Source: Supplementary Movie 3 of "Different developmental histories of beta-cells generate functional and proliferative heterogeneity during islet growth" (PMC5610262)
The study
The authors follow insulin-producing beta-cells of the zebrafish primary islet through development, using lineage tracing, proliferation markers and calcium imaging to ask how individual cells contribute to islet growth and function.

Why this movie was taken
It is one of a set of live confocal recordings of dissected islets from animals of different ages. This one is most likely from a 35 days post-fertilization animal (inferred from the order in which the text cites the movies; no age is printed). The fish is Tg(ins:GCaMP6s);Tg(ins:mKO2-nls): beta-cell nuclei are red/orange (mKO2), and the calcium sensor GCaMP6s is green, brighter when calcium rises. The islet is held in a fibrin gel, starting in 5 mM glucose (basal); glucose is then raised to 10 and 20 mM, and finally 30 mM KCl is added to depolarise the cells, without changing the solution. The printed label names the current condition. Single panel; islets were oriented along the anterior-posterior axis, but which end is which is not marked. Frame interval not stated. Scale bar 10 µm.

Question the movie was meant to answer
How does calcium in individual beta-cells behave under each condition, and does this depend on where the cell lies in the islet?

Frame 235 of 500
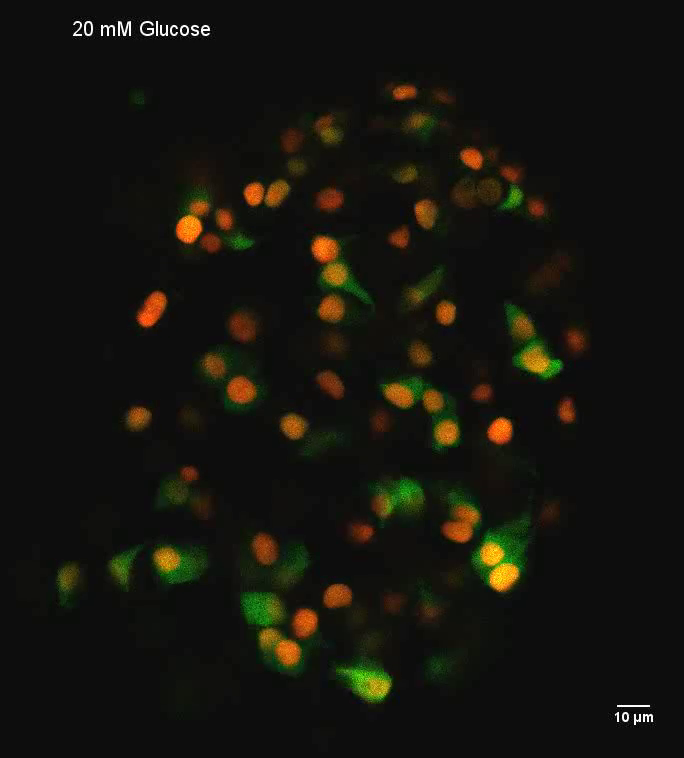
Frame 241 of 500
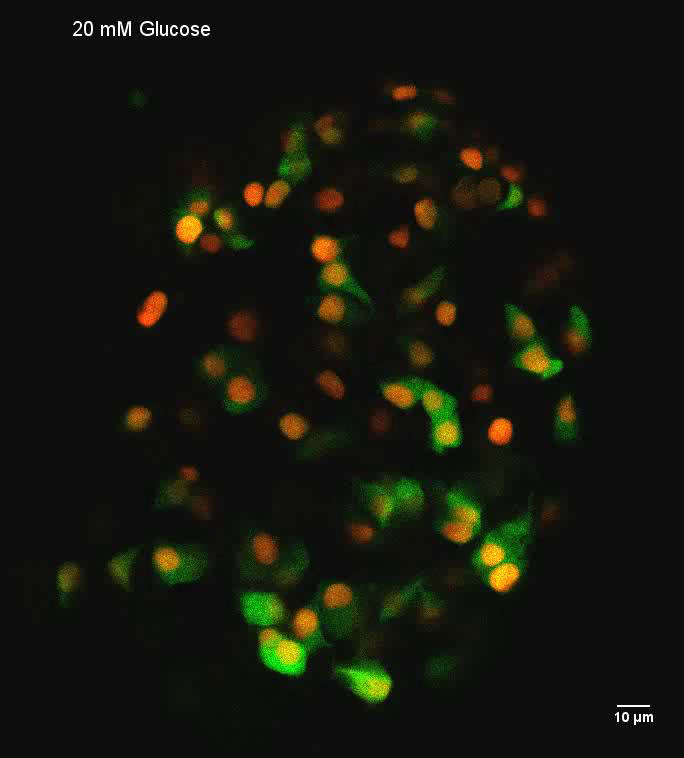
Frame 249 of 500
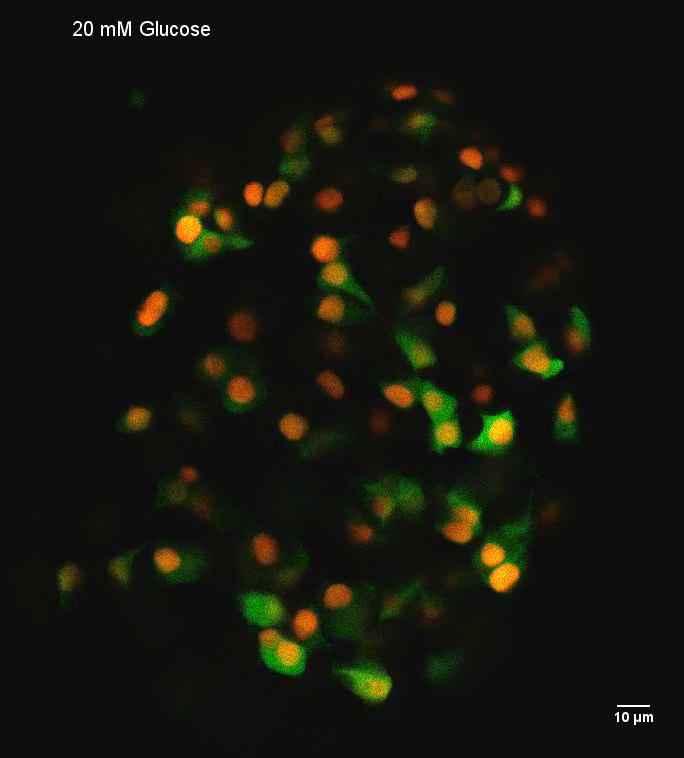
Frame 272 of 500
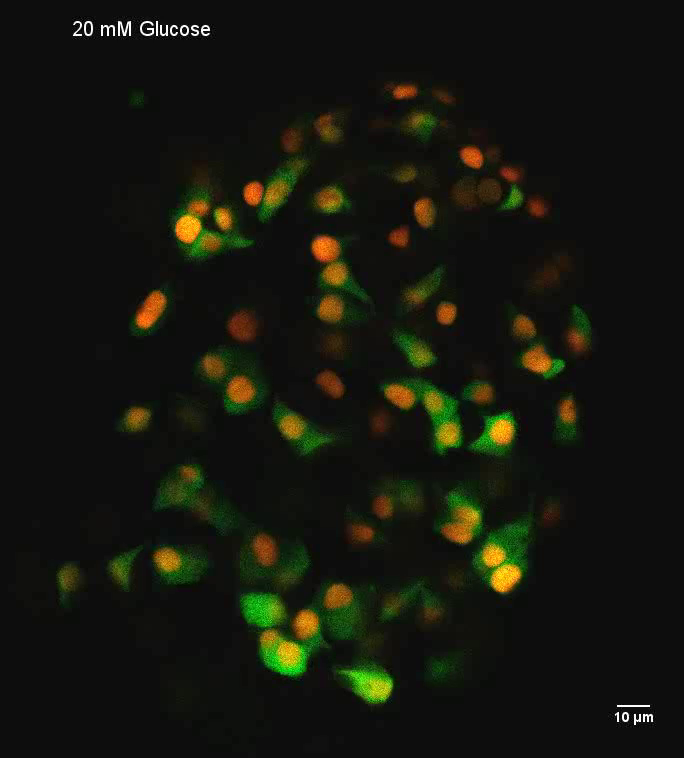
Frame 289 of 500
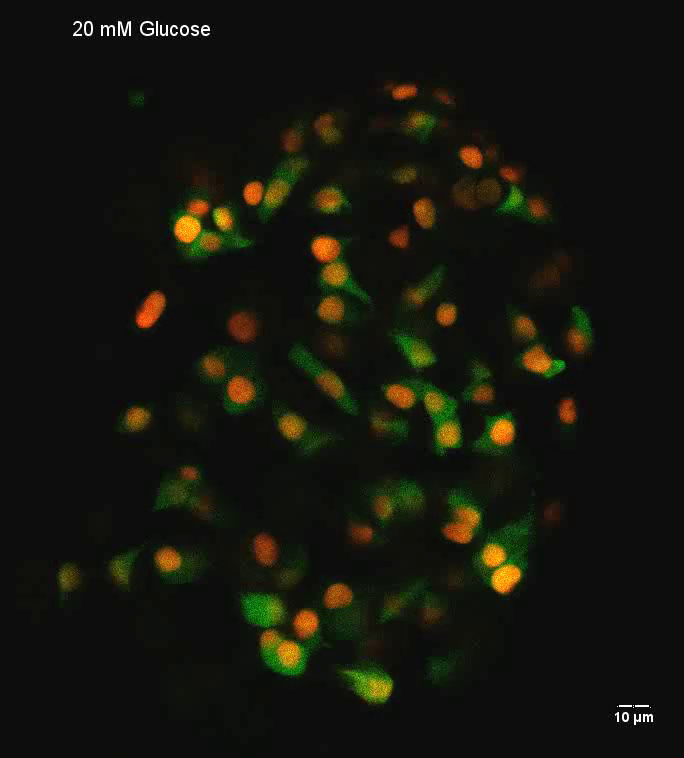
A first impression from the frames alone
Cells that are quiet in glucose give some of the strongest KCl signals. Seen: the spindle-shaped body and several arc cells are silent or weak through 20 mM glucose, yet from frame 383 and again from 440 to 500 they are among the brightest cells in the islet. The tapered cell's half, vigorous in glucose, shows little extra signal in KCl and partly declines. The earlier scoring found 12 of 24 cells at this end responding in 20 mM against 41 of 42 elsewhere. Inference: these cells may have ample calcium entry but weak glucose sensing. Alternatively, previous activity may leave channels partly inactivated in the rest, so rested cells flare harder.

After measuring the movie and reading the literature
Glucose-silent cap cells flare brightly in KCl
In one zebrafish islet, 11 of 12 insulin cells at the anterior tip that ignored high glucose responded strongly when potassium depolarised them, so their calcium entry works; why they ignore glucose, and whether they are truly stronger than the other cells, is untested.

A beta-cell can ignore glucose because glucose fails to depolarise it or because it cannot admit calcium when depolarised; KCl separates the two. The experiments that would establish cause (KCl first, tolbutamide, calibration, a maturity label in this islet) cannot be run on these files, so cause is inferred.

What is seen is clear. Of 19 cells in a cap at one end, 12 stay quiet through 20 mM glucose, and 11 of those 12 respond strongly to KCl. Cap medians are +6 in glucose and +80 in KCl; the other 58 nuclei show +51 and +48, and 10 of the 12 brightest cells at the end are in the cap. Whole-cell boxes agree, and the nuclear red does not brighten with the flare. Two cells fire early and transiently; most rise at 429-464. Some neighbouring nuclei may share a ring, and one posterior cell ranks sixth by KCl peak.

So calcium entry works in these cells, and their weakness lies upstream. The movie is Fig. 4b of the paper, with this end printed Anterior and age 35 dpf. The paper places younger, Ucn3-negative cells there at 25 dpf and shows individual cells responding only to KCl. Immaturity is likely but unmarked here.

Whether the KCl response is truly stronger is not settled, and much speaks against a general rule. None of 12 quiet objects outside the cap flares; outside the cap more active cells have larger KCl signals; position predicts the late rise better than glucose history. None of the four other movies shows a significant cell-level excess: Movie 2 leans that way (p=0.18), Movie 5, after only 7.5 mM glucose, shows equality, Movie 1 the opposite, and Movie 4 has almost no silent cells. Two ordinary contributors remain. Glucose-active cells end KCl below their own glucose peaks, as prior activity might cause. KCl was added to a static bath, the cap rises from its tip inward and the posterior is still rising at the end, though Movie 2 has no such gradient. Sensor level is uncalibrated.

The paper prints the bright arc but does not discuss it, plots a responsive anterior cell, and scales each cell to its own maximum. Its seven-islet 35 dpf average is not overturned by one islet. What remains is a late example of a cell state the authors described at 25 dpf, plus an unreported amplitude difference in one islet.

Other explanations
1. Earlier activity or prolonged 20 mM glucose lowers the KCl response of the rest; about 40% as a contributor to height, untested. For: active cells fall; within the cap, glucose activity and KCl signal are inversely ranked (-0.63, p=0.004); after only 7.5 mM the silent excess is absent. Against: outside the cap the rank correlation is +0.66; 0 of 12 quiet objects there flare; in a regression of the late rise, position matters (-15.8 per 100 px) and glucose peak hardly (+1.5 per 50); Movie 1 active tiles hold their level.
2. Uneven KCl delivery in a static gel; about 35% as a contributor. For: KCl added without changing solution; cap rise runs from the tip inward (rho 0.67, p=0.002), troughs are later posteriorly (0.53), posterior still rising at the last frame. Against: no order among non-cap cells (rho 0.00); in Movie 2 quiet cells rise nearly together with no gradient (mostly frames 398-407, rho -0.01); glucose-active neighbours at x<230 gain only +14 to +53.
3. Uneven glucose delivery; about 10%. Active cells lie in and beside the cap.
4. More reporter in the cap; about 15% as a contributor. Resting green 27 vs 29, mKO2 81 vs 115, p=0.11 speak against; no calibration.
5. Sensor ceiling in active cells; about 10%. It cannot make signal fall below a cell's own earlier peak.
6. Damage with calcium overload; about 10%. A sustained plateau would fit; no death or blebbing was noticed.

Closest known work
Nearest: PMC5610262 (source, opened). Same: anterior, younger beta-cells silent in glucose and responsive to KCl. Left as new: a persistent cap of such cells in a 35 dpf islet, and its KCl amplitude relative to other cells in that one islet.
PMC6300091 (opened): 5 dpf zebrafish islets, about 83% of cells respond to 20 mM glucose, KCl confirms excitability; no regional amplitude comparison in the passages read. PMC6546968 (opened): adult zebrafish islets, glucose then KCl, normalised to KCl because excitability varies; no silent subset in the passages read. PMC10709271 (opened): glucose-responsive fraction of regenerated zebrafish beta-cells; no KCl passage returned. PMC4052007 (opened): fewer glucose-responding cells in db/db mice; not KCl amplitude. PMC5845110 (abstract opening only, not opened): calcium channels in maturing rat beta-cells.

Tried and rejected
Frame duplication, drift and focus change. Ring contamination, repeated with whole-cell boxes. A rule that any quiet cell flares: fails, 0 of 12 outside the cap. One KCl front across the whole islet: orders the cap only. Tile comparison across five movies: tiles are not independent, so p values are descriptive.

